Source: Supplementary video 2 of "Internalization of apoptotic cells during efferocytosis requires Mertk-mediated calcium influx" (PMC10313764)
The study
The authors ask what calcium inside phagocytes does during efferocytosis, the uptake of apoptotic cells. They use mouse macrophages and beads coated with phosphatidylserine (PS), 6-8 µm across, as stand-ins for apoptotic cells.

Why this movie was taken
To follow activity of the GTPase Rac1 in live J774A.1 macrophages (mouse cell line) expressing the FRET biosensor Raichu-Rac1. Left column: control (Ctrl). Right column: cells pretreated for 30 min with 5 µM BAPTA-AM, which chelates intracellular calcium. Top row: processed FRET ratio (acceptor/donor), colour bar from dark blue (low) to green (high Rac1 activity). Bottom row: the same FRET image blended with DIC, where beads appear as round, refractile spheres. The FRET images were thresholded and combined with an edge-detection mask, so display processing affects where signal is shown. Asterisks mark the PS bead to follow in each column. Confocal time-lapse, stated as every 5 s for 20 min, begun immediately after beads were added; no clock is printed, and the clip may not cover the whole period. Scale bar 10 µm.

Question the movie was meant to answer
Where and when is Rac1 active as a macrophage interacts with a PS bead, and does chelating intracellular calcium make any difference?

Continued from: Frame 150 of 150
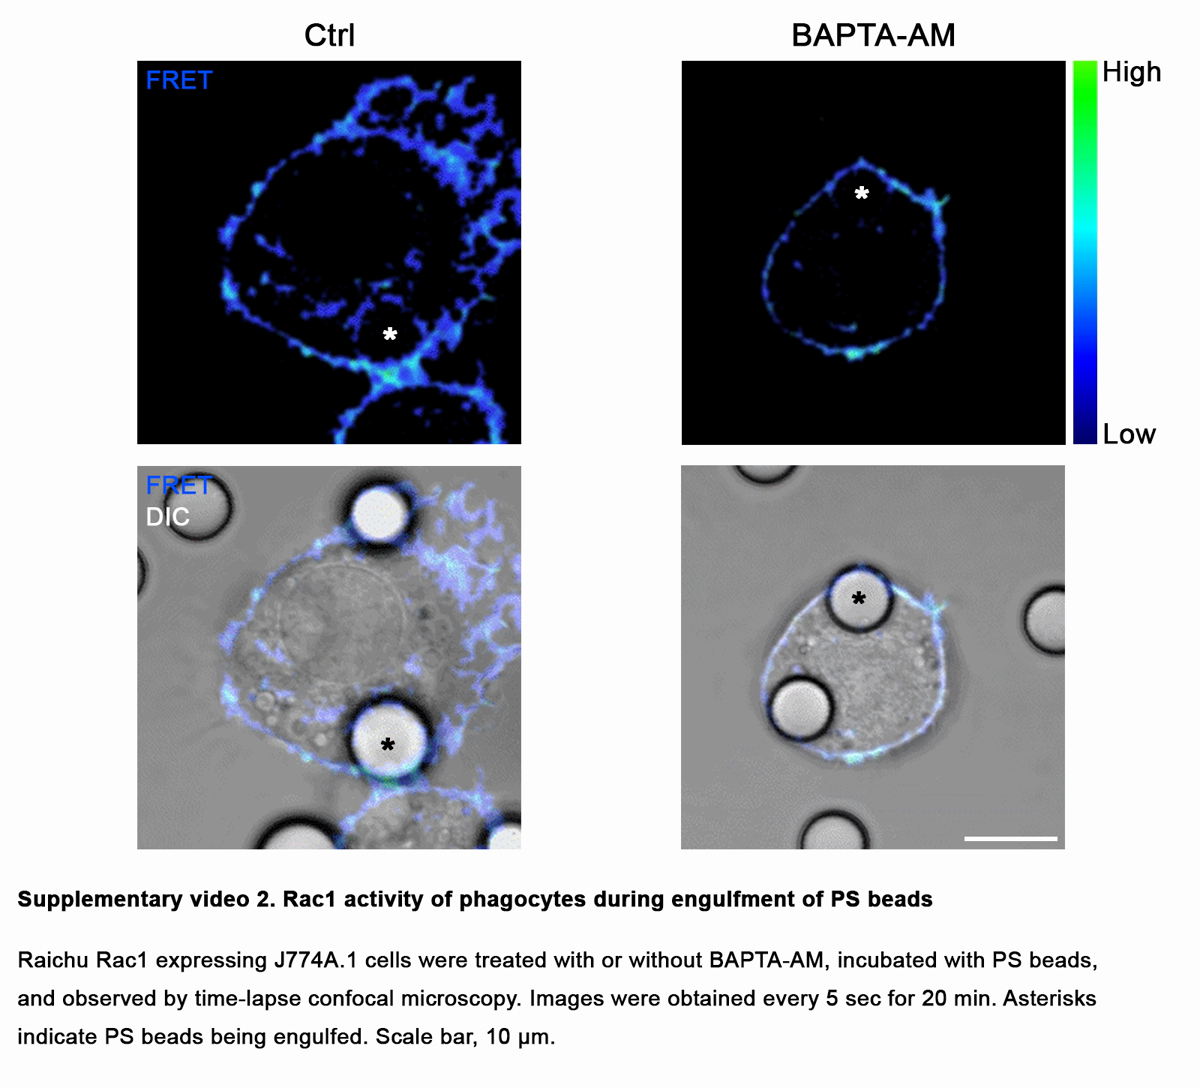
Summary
Macrophages recognise PS on a target; in other work, this recruits Rac1 activators, and Rac1 drives the branched actin that builds a phagocytic cup. The file shows two new images per three frames, so at 5 s per image the BAPTA column lasts about 8 min and the control about 4.3 min; if the clip instead spans the stated 20 min, times are about 2.4 times longer. The control macrophage already touches its bead at frame 1. It advances a sheet that thins, regrips, rings the bead by frame 24 (about 1.3 min) and largely encloses it in this plane by frame 39 (about 2 min), then draws it about 2 µm inward by frame 58. This column is a held image from about frame 79.

The BAPTA-treated macrophage stays round and repeatedly raises and loses small protrusions. A membrane patch spreads over part of its bead (frames 67–76) and resolves into two short arms that stall. Between frames 121 and 127 (about 7 min, within some 20 s) they join over the bead, which sinks about 2 µm by frame 150. Sealing is unproven in both cells.

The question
The movie answers this partly. Rac1 is active where membrane extends around the bead, and also before enclosure and in ruffles away from it. In the control, activity along the bead's flanks stays close to that of the distant cortex and falls with it after enclosure, whereas the outer cap goes from about equal to the distant cortex to twice as active, although the neighbour lies against it. The BAPTA arch is about 1.4 times as active as the rest of the cell, then eases (frame 150). Brief cell-wide rises and dips are largely shared with the neighbour in the control, so they are probably not Rac1 events.

Chelation accompanies a lower displayed ratio at first (roughly half the control's), less ruffling and much later enclosure, but does not abolish Rac1 activation or the cup. The control's ratio then declines until the two are similar by frame 79, so the difference is not constant. One cell per condition, unmatched contact times, a bead that settles into focus late, thresholding and possible bleaching prevent a causal conclusion.

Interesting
1. The BAPTA cell switches from a stalled cup to enclosure within some 20 s. Engulfment may need a threshold of receptor engagement, or chelation may wane. In the paper's Supplementary video 1, displayed Fluo-4 signal in a BAPTA-treated primary macrophage stays flat after an early rise, while the control's climbs more than threefold, which argues against waning. Loss of Crbn, which raises calcium influx, speeds cup closure in other work (PMC7603501). Imaging calcium with actin, with timed bead placement, would separate these ideas.

2. The control's cross-section widens from roughly 18 to 25 µm between frames 1 and 49 and its rear advances about 7 µm by frame 67, while the BAPTA cell stays near 20 µm and in place. Calcium may support spreading, motility or membrane delivery. A focus change is possible for the width. Volumetric imaging with a membrane dye, with and without beads, would test it.

3. The BAPTA cell's far side repeatedly forms Rac1-active protrusions (about frames 43–136). They persist while the arch forms and vanish only afterwards, so competition between ruffles and cup for actin or Rac1 activators is not clearly supported. Local optogenetic Rac1 activation opposite the bead should delay enclosure if it matters.

